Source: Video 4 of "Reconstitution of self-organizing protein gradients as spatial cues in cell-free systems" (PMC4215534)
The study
The authors put purified bacterial Min proteins into microfabricated, open-topped PDMS compartments lined with a supported E. coli lipid membrane, and test how compartment shape and size affect the distribution of the proteins. MinD is an ATPase that binds membrane; MinE stimulates its ATP hydrolysis. No living cells are present.

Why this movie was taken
It belongs to the experiments varying compartment width, and uses wide compartments (50 µm). MinD and MinE are present with ATP (general protocol: about 1 µM of each protein, 2.5 mM ATP); 10% of the MinE carries Alexa 488. The single grey channel is therefore labelled MinE; MinD is unlabelled here as far as stated. Confocal time-lapse, with the focal plane typically at the compartment bottom. Nine rounded-end compartments are visible in three rows, with three lengths increasing from left to right. Scale bar 50 µm. 70 frames covering 6 min, so roughly 5 s apart if evenly spaced; no clock is printed.

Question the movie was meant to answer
How is MinE signal distributed over time in compartments of this width, and does it differ between compartments?

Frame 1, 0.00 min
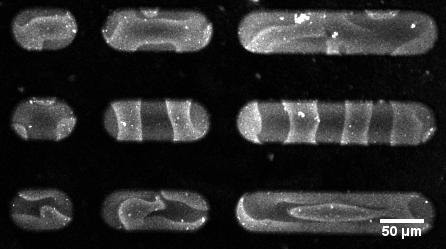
Each compartment is a cell-free Min oscillator, with MinD, MinE, ATP and an E. coli lipid membrane and no living cell. From other work, MinD-ATP dimerises and binds membrane cooperatively, recruiting more MinD and then MinE. MinE triggers ATP hydrolysis, MinD detaches, and it must exchange ADP for ATP before rebinding. This cycle of attachment, release and diffusion makes waves or, in rod-shaped cells, the pole-to-pole oscillation that keeps division at midcell. The experiment asks whether a 50 µm wide compartment, far larger than a bacterium, still aligns the pattern with its long axis.

The system is already patterned. MinE sits in sharply bounded membrane zones, presumably where MinD is bound, separated by depleted membrane. The middle-row long compartment holds transverse bands roughly 60 µm apart, close to the compartment width, so a wave has room to run across as well as along. Its neighbours differ: the long one below has an elongated island and lateral zones, the medium one beside that a curled front, and the shortest in the middle row patches at its margin. MinE is concentrated along many zone edges, which in known Min waves marks the rear, where MinD is being released. One frame cannot show direction; the compact, very bright spots are probably protein aggregates.

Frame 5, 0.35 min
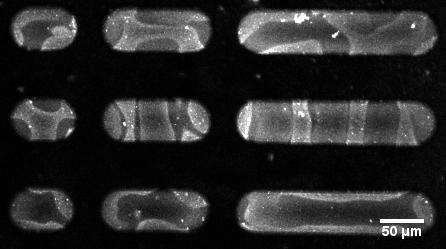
MinE-rich zones are being dismantled from their edges while new zones grow on the membrane between them. In the long middle-row compartment, the two inner bands narrow from both sides but keep nearly the same centres, the more polar one shrinking from about 34 to 20 µm; each edge recedes roughly 0.3 µm/s. The elongated island below shrinks inward behind its MinE rim and vanishes. This supports the rims as detachment fronts, where MinE probably accumulates as MinD becomes sparse and drives the remaining MinD off by ATP hydrolysis.

Released MinD presumably recharges with ATP and binds elsewhere. The medium middle-row compartment gains a sharply edged zone between its old bands, and the shortest there inverts, its centre filling as its marginal patches give way to depleted arcs. Such exchange looks more like a standing oscillation than a travelling wave, though half a cycle cannot settle it. The long top compartment, where depletion spreads obliquely, follows a different geometry.

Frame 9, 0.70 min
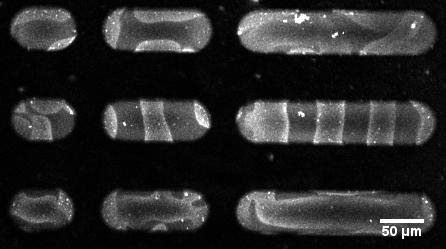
The Min oscillators complete a hand-over between neighbouring membrane zones, and the old note's standing-oscillation reading gains support. In the long middle-row compartment both inner bands narrow in place and vanish, while the membrane between them becomes the new bands, centred almost midway between the old positions. These too gain MinE-rich edges and shrink, to about 32 µm wide, so detachment has probably begun there already. Thin depleted lines separate old from new zones during the exchange; probably MinE lingering at the old rim keeps MinD from rebinding there.

The medium middle-row compartment loses its flanking bands as wedges retreating to the side walls, and dim MinE returns there. Above it, the H-shaped zone pinches at its waist, leaving an island that disappears, as side-wall and end zones brighten.

Below the banded compartment, its equally sized neighbour instead exchanges side-wall zones for a long central one. At 50 µm width, compartment shape apparently permits several modes, with the starting state perhaps choosing among them.

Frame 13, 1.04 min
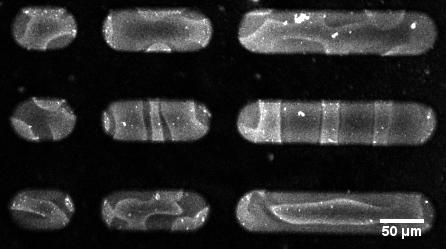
The Min oscillators run the hand-over again with the roles swapped, which strengthens the standing-oscillation reading. In the long middle-row compartment the newer inner bands narrow from both sides about fixed centres, from roughly 31 to 20 µm, while dim MinE rises between them. This resembles the opposite phase at 0.35 min, suggesting a half-cycle near 0.7 min. The end zone, until now touching the pole, is eaten from the polar side as well, along a curved MinE-rich rim.

The medium compartment beside it is further along: its central band thins to a strip while both flanks refill, stopping at narrow depleted lines. These are probably membrane where MinE still outnumbers MinD, delaying rebinding.

In the long bottom compartment, rims on both sides of the neck linking the central zone to the side wall beside the pole converge, and the neck disappears, leaving a tapered island. This fits two detachment fronts exhausting the MinD between them. The long top compartment keeps rearranging along oblique fronts, so equal-sized compartments still differ.

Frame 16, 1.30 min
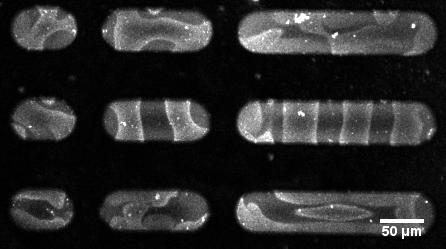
The long banded oscillator finishes its second hand-over, and the outgoing zone collapses faster as it shrinks. Its middle band narrows from about 20 to 14 to 7 µm in successive frames, then is gone. Less membrane-bound MinD probably means more MinE per MinD, so hydrolysis clears the remainder ever faster. The replacement bands sit midway between the old ones, gaining MinE-rich rims and starting to narrow just as their neighbours disappear, the same phase as at 0.70 min. The earlier set vanished near 0.6 min and this set near 1.3 min, so the half-cycle stays close to 0.7 min. MinE also refills the pole, leaving the adjoining old zone as a remnant at the side wall.

The medium compartment beside it loses its central strip slightly earlier, and both flanking bands already recede from the centre and from the refilling ends.

In the long bottom compartment, the central zone tapers to a spindle while side-wall zones persist, so its centre-to-side mode continues. A depleted channel also reaches the wall, splitting the polar zone from a side zone.

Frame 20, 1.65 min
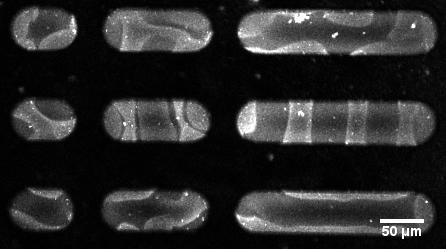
The Min oscillators are in the detachment half of another hand-over, and MinD release speeds up where a zone is nearly gone. In the long bottom compartment the central spindle narrows from about 19 to 10 µm, each flank receding roughly 0.4 µm/s, while its tips retreat near 3 µm/s. Two oblique rims converging like a zipper would explain the fast tips. Yet the last 10 µm or so of width disappears within one frame, which needs about 1 µm/s per flank, so MinE probably strips MinD faster, or throughout the remnant, once little is left. The side-wall zones then thin as well, and their bridge near the far end is cut.

In the banded compartment, bands narrow about nearly fixed centres to about 28, 22 and 16 µm. The first two are still wider than at 0.35 min, although 1.3 min have passed, so the full period is slightly longer than that.

The medium compartment beside it is again ahead. Its centre refills up to thin depleted lines while its core stays dimmest. That core lost its old zone last, so MinD probably rebinds last there.

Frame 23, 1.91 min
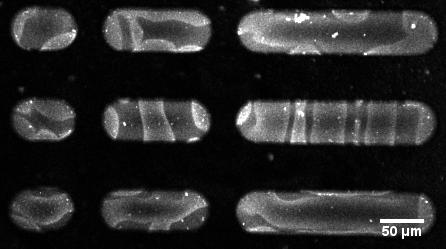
The Min oscillators hand membrane over again, and the long banded one reveals a phase lag along its axis. Its three bands shrink from about 29, 23 and 19 µm to about 15 and 7 µm and, for the third, nothing: each loses width at a similar rate, so the band that began detaching first ends first. Neighbouring stretches are thus probably coupled through shared bulk MinD and MinE, but not perfectly synchronised. MinE fills the membrane between them, still held back by thin depleted lines.

The medium compartment beside it again leads. Its flanking bands break into side-wall remnants, while the central zone gains MinE-rich rims and narrows to about 28 µm. Its slanted edge follows the slant of the earlier depleted line, so each zone's shape is partly inherited from the zone it replaces.

In the long and short bottom compartments, side-wall zones thin to strips as MinE returns inside a rimmed central zone, dimmest at its core. The centre-to-side mode therefore persists alongside the banded one.

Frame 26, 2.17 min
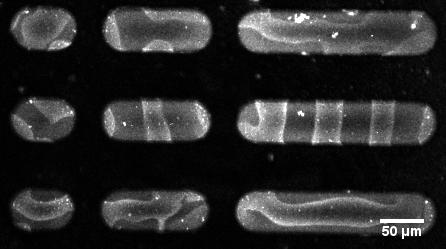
The long banded oscillator completes its third hand-over, and detachment starts slowly and ends fast. The middle replacement band loses only about 8 µm (39 to 31 µm) about a fixed centre, as its edges gain MinE. The outgoing wedge between bands instead shrinks from about 15 to 9 µm and is gone one frame later. This fits MinE gradually building up at edges, then overwhelming the little MinD left. Only a compact bright spot stays on the cleared membrane, supporting the aggregate reading. At the pole, the last old cap vanishes while the new zone wraps around it, leaving a hook joined to the band.

The medium compartment beside it shrinks its central band and end caps together, as dim MinE refills between.

In the long bottom compartment, side-wall strips vanish, and MinE-rich rims line the central zone, still continuous with one pole. In the medium one beside it, the bridge to the wall thins between two rims and a depleted channel cuts off the end zone, the same local front closure seen earlier.

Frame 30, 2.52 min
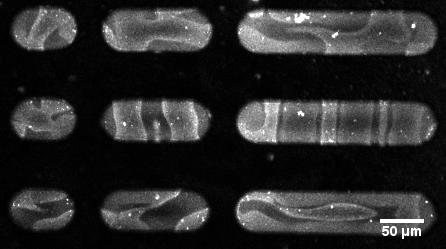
The Min oscillators are again in the detachment half of a hand-over. In the long banded compartment, three bands shrink about fixed centres to roughly 14, 17 and 8 µm. The middle one loses width slowly at first, then faster, supporting gradual MinE build-up at its edges. MinE returns between bands, leaving thin depleted lines, probably where residual MinE still blocks MinD rebinding. The middle band's 1.04 min width recurs just before 2.5 min, which sets the full period at about 1.4 min, twice the half-cycle seen earlier.

The medium compartment beside it leads: its central band breaks into faint remnants and its polar caps vanish, while flanking bands already carry MinE-rich rims.

In the long bottom compartment, the central zone becomes a spindle again. Its flanks recede about 0.3 µm/s and its far tip faster, while both side walls refill, so the centre-to-side mode recurs. In the medium one beside it, the wall bridge disappears, and an oblique depleted region separates the rimmed zones.

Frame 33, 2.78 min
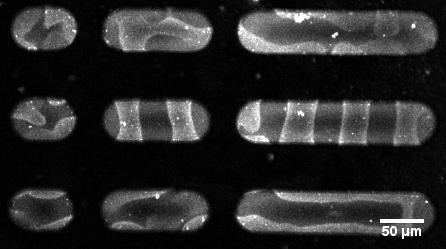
The Min oscillators finish a fourth hand-over, and an earlier state recurs. In the long banded compartment the middle outgoing band collapses from about 17 to 11 to 5 µm, then is gone, again fastest for its size at the end. The replacement bands gain MinE-rich rims and narrow more slowly, the larger from about 39 to 36 µm. At the pole the old zone is cut back to a remnant on the side wall while the cap refills, much as at 1.30 min, which supports a period near 1.4 min.

The long bottom compartment loses its central spindle to a faint trace. Its tips retreat 3-4 µm/s each, and its last roughly 10 µm of width again goes within one frame. The trace marks the old interior rather than a shrunken outline, so MinE probably clears MinD throughout the remnant as well as from its edges. Side-wall zones, now rimmed, persist, and their far bridge thins again.

The long top compartment now also has MinE-rich side walls around a depleted centre, perhaps drifting toward the centre-to-side mode; its next hand-over will test this.

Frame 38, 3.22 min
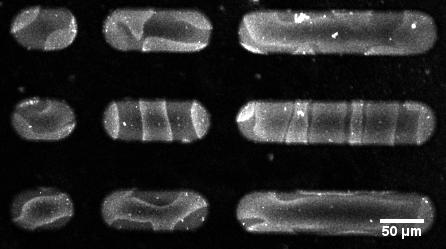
The Min oscillators start another hand-over, and the medium middle-row compartment shows how an outgoing zone breaks up. Its flanking bands narrow into hourglasses between thin depleted lines. One waist, about 17 then 12 µm wide, clears within the next frame, leaving MinE-rich triangles at the side walls that then fade. Clearance at the waist outpaces earlier edge recession, supporting MinE-driven MinD release throughout the thinned remnant. The hourglass probably inherits its shape partly from the bowed edge facing the rounded cap. The new central zone and both caps already carry rims.

In the long banded compartment, the three bands reach about 19, 13 and 0 µm, with the third again gone first, so the lag seen at 1.91 min persists from cycle to cycle.

The medium top compartment departs from its earlier H-shaped exchange. One half of its central zone clears first, leaving a stub across the width that narrows to a wedge, so its mode is not fixed.

In the long bottom compartment, wall zones thin to strips as MinE refills the centre. The long top one also refills its centre while side-wall zones shrink to patches, partly supporting its drift toward centre-to-side exchange.

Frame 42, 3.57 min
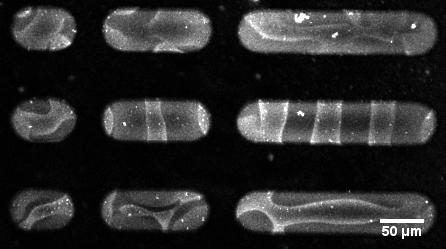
The Min oscillators finish another hand-over and return to their 2.17 min state, supporting a full period near 1.4 min. In the long banded compartment, the outgoing wedge clears from its narrow end, and its tip retreats to one side wall. About 28, then 17 µm of its length remains before it vanishes, so MinE probably strips MinD soonest where the zone is thinnest. The middle replacement band gains MinE-rich rims and narrows to roughly 30 µm. The old polar remnant disappears as MinE fills the pole beside the adjoining band.

The medium compartment beside it still leads. Its central band narrows from about 32 to 22 µm, faster toward the end, while both caps shrink and MinE refills between them.

The long bottom compartment loses its side-wall strips, leaving a rimmed central zone joined to one pole. Its medium neighbour again thins its bridge to the wall, so even irregular geometries recur. The long top one clears its wall patches as faint central rims appear, still too oblique for a clean centre-to-side mode.

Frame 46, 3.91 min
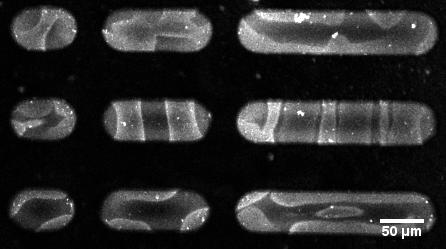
The Min oscillators are again in the detachment half of a hand-over. In the long banded compartment, bands narrow about nearly fixed centres from about 32, 31 and 29 µm to 14, 18 and 10 µm. These nearly match the 2.52 min widths, firming up a period near 1.4 min.

The medium compartment beside it leads: its central band thins to about 14 µm between depleted lines, then collapses to a mid-width remnant and is gone one frame later, as rims form on the flanking bands.

In the long bottom compartment, the central zone is cut from the pole and becomes a spindle. Its thin polar tail loses roughly 45 µm in one frame, while the opposite tip retreats about 2 µm/s. MinE probably clears MinD along nearly the whole thinned tail at once. The medium neighbour's bridged centre clears similarly, leaving rimmed wall zones.

The long top compartment regains extensive wall zones around a depleted centre, strengthening the case for centre-to-side exchange despite ragged fronts.

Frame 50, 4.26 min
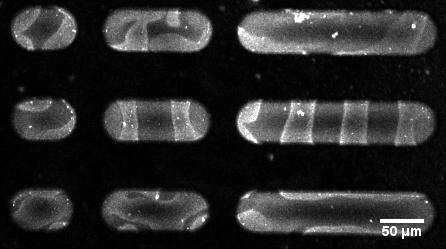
The Min oscillators finish another hand-over, and the long banded compartment shows where MinD lets go last. Its outgoing bands each shrink to a remnant on a side wall before vanishing. The middle band is about 15 µm wide at one wall and 20 µm at the other; it becomes a wedge on its wider side, then is gone a frame later. The more polar band ends at the opposite wall, also where it was broader. This supports earlier clearance where a zone is thinnest. The replacement bands, now rimmed, narrow to about 32, 29 and 20 µm, resembling 2.78 min. The pole does not repeat: a V-shaped old zone persists on both walls with denser MinE, so recurrence is imperfect there.

In the long bottom compartment, the spindle's tips retreat nearly 3 µm/s, then its last remnant, roughly 27 µm long and 7-10 µm wide, clears within one frame. Tip retreat alone could just cover that length, so only the width, which would need flanks about twice as fast as before, favours release throughout the remnant. The long top one flattens its wall triangles as dim MinE spreads inward.

The medium middle-row compartment's bands become hourglasses again, about 18-21 µm at the waist.

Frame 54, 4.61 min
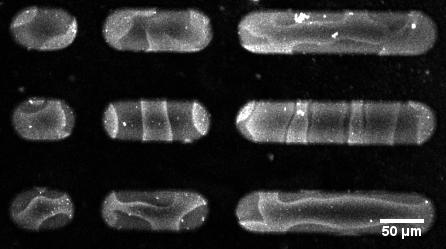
The Min oscillators hand over again, with the long banded compartment's bands at about 18, 15 and 0 µm, nearly the 3.22 min widths and again with the third gone first. This sets its period near 1.4 min, but the phase lag grows: over the first three cycles the third band vanished about 8, 15 and 20 s before the first. It thus cycles slightly faster, and coupling along the compartment does not lock the phases. The V-shaped polar zone left over at 4.26 min loses one arm.

In the medium compartment beside it, one hourglass waist clears from about 12 µm within a frame; the other narrows from about 15 to 9 µm and clears a frame later. MinE-dense triangles last longest at the side walls. Above it, a wedge likewise retreats to the wall and disappears, so late MinD release there spans different modes. Broad ends probably hold more MinD per MinE, though extra membrane on the walls could contribute. The new central band already carries rims and narrows from about 37 to 32 µm.

The long top compartment now builds a rimmed central zone as its wall zones clear, its clearest centre-to-side exchange yet, joining its long bottom counterpart.

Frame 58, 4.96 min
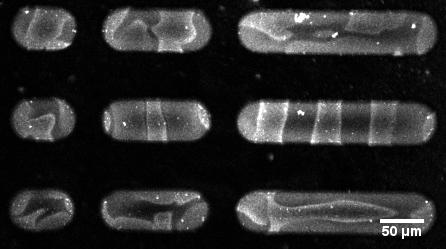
The Min oscillators finish another hand-over, and the long banded one corrects its polar irregularity. The last arm of the old polar zone disappears as MinE fills the pole, while the new band's pointed polar edge recedes about 10 µm at its middle and much less at the walls, leaving it nearly straight. A protruding tip is probably exposed to detachment from both flanks, which would smooth the zone. The outgoing bands again end as wedges on a side wall, the middle one first. The rimmed replacements measure about 32, 31 and 29 µm, recalling the state shortly after 3.57 min and again fitting a 1.4 min period.

The medium compartment beside it narrows its central band to about 22 µm and shrinks both caps, also as at 3.57 min.

In the long bottom compartment, the spindle abruptly loses roughly 40 µm of thinned tail, supporting MinD release throughout thin remnants. The long top one's central zone breaks down to an island as MinE refills both sides, extending its centre-to-side exchange, though less regularly.

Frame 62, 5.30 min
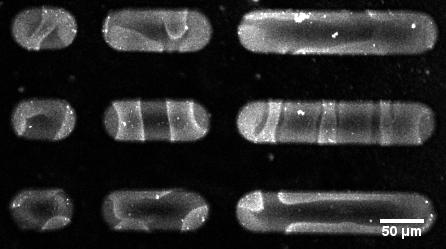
The Min oscillators repeat the detachment half of the cycle, and thin parts of a zone again let go first. In the long bottom compartment, a depleted channel cuts the central zone from the pole. The spindle then clears along a thinned neck roughly 40 µm long, leaving two separate islands, and both vanish a frame later. Flanks converging on a neck could also part it, but stretches up to about 10 µm wide empty within one frame, over twice the usual 0.4 µm/s recession. MinE therefore probably strips MinD along the whole neck wherever little MinD remains.

In the long banded compartment, bands narrow to about 15, 17 and 12 µm, nearly the 3.91 and 2.52 min widths, supporting a 1.4 min period. A depleted crescent opens between the first band and the refilling pole.

The medium compartment beside it loses its central band to a mid-width remnant, as at 3.91 min, while the flanking bands gain rims. Late release at walls, stressed at 4.26 and 4.61 min, is therefore not general and probably follows zone shape.

The medium top compartment now carries a rimmed zone across its width, which lets go at one wall and leaves a tongue on the other. The long top one loses its central island, while its wall zones persist as thinning strips.

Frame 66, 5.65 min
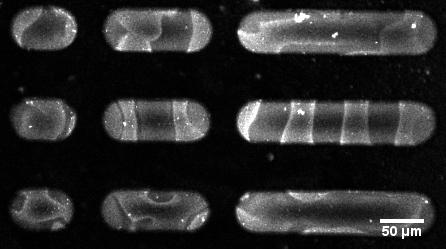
The Min oscillators finish another hand-over, repeating the state of 4.26 min. In the long banded compartment, the first outgoing band clears mid-width, leaving remnants on both side walls, while the middle one retreats along its length toward its broader wall, then vanishes. This again fits MinE stripping MinD soonest where a zone is thinnest. The rimmed replacements narrow to about 31, 30 and 20 µm, firming up a 1.4 min period. The pole differs: a single slanted cap replaces the V. The neighbouring band has the same slant as its predecessor, supporting inherited zone shape.

The medium compartment beside it narrows its flanking bands to about 15-18 µm as MinE refills the centre. The medium top one loses its wall tongue to a thin patch and now splits mostly lengthwise, with a broad zone toward one end and a rimmed cap at the other.

In the long bottom compartment, one wall strip loses roughly 55 µm of thinned tail in one frame, leaving an island, so sudden clearance also occurs along walls. In its medium neighbour, a MinE-rich arc expands from the wall around depleted membrane, much as near 3 min, probably a detachment front spreading outward. The long top one gains only faint, oblique central rims, so its centre-to-side exchange stays irregular.

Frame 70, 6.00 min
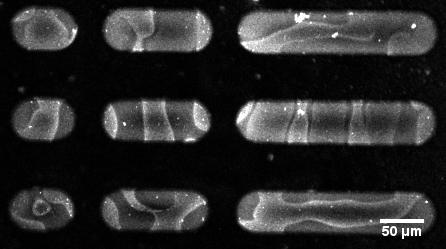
The Min oscillators begin another hand-over, and detachment fronts close inward or open outward depending on zone shape. In the short bottom compartment, the central zone loses its last neck to the wall within one frame, leaving a MinE ring about 20 µm across around a dimmer core. In its medium neighbour, the MinE-rich arc deepens from about 14 to 22 µm at roughly 0.4 µm/s, the usual edge speed, supporting an outward detachment front.

The medium middle-row compartment first clears one flanking band; the other survives as a MinE-dense triangle, then a sliver at the side wall. The rimmed central zone stays broader toward that wall, probably because detachment started later there.

In the long banded compartment, two slanted bands shrink to about 15 and 17 µm on average, 10 µm where thinnest, close to 4.61 min, while membrane beside the far cap clears. This again fits a 1.4 min period.

The medium top compartment keeps a zone across its width facing an end cap over depleted membrane. Having begun with an H-shaped centre and side-wall zones, it has changed mode within a few cycles.

The long bottom compartment now has a rimmed central zone, and the long top one a tapered, oblique one. At 50 µm width, similar timing thus accompanies banded, centre-to-side and irregular patterns, even at equal length.

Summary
MinD presumably binds membrane cooperatively and recruits MinE, which triggers ATP hydrolysis and MinD release. Released MinD must exchange ADP for ATP before rebinding. The movie supports this cycle indirectly, since only MinE is labelled.

MinE zones were present at 0.00 min. They gained MinE-rich rims, shrank, usually vanished, and were replaced on the membrane between them. In the long middle-row compartment, bands roughly 60 µm apart narrowed about nearly fixed centres and alternated with bands midway between them, a standing oscillation. A hand-over took about 0.7 min and a full period about 1.4 min, so the states at 4.61 and 6.00 min nearly match. Its medium neighbour cycled likewise, slightly ahead. Phases were not locked: in the long compartment one end band's lead grew from about 8 to 20 s.

The long bottom compartment instead exchanged a central zone (0.00, 4.61, 6.00 min) for side-wall zones (1.65, 2.78 min). The long top one rearranged along oblique or curved fronts. The medium top compartment changed mode, from an H-shaped centre and side-wall zones before about 3 min to zones spanning its width by 5.1-6.0 min. No mode took over all nine compartments within 6 min.

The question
At 50 µm width, MinE alternates between complementary membrane zones, and the arrangement differs between compartments. The banded pair shows it at 0.00, 2.78, 4.61 and 6.00 min, and the long bottom compartment switches from side walls (2.78 min) to centre (4.61 min). All nine cycle every 1.2-1.4 min, but length alone does not set the mode: the three long compartments show bands, centre-to-side exchange and irregular oblique fronts. Recurrence is also uneven, strongest in the banded pair and weak in the shortest middle-row compartment; the short bottom one has a linked zone at 4.61 min but a ring at 6.00 min.

The movie answers the descriptive question clearly, but the role of width only partly: it contains no narrower compartments, few replicates per length, and neither MinD nor the start of patterning. The paper's companion width movie shows steady alternation along very narrow compartments, wall-to-wall alternation at about 14 µm and irregular fronts at about 24 µm, which fits loss of a single preferred axis once a compartment is wide.

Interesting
1. Equal-length compartments hold different modes at similar timing, and the medium top one changes mode. The system may be multistable, as in shaped E. coli cells, where distinct Min patterns persist at the same geometry (PMC4923923), with the starting state choosing the mode. The difference and the change are certain; the cause is not, since membrane or fabrication could vary. Restart the same compartments repeatedly with fresh protein and ATP, follow many cycles, and see whether each mode returns.

2. Thin depleted lines separate old from new zones (1.65, 4.61, 6.00 min), and band slants recur. MinE can stay on membrane after MinD leaves (PMC3854456), so lingering MinE may delay MinD rebinding, letting each zone inherit its predecessor's outline. I am confident of the lines, moderately of inheritance, and less of the mechanism. Image labelled MinD with MinE, and try MinE mutants that bind membrane poorly, allowing for their shorter pattern wavelength (PMC5473585).

3. Thinned remnants clear suddenly: the long bottom spindle broke into two islands at about 5.22 min, which were gone by 5.30 min. Stretches about 10 µm wide emptied within one frame, over twice the 0.3-0.4 µm/s of wider zones. MinE may strip MinD throughout once MinD is sparse, although accelerating edges could look alike at roughly 5 s intervals, so I am only moderately confident. Image faster in two colours and vary the MinE:MinD ratio.

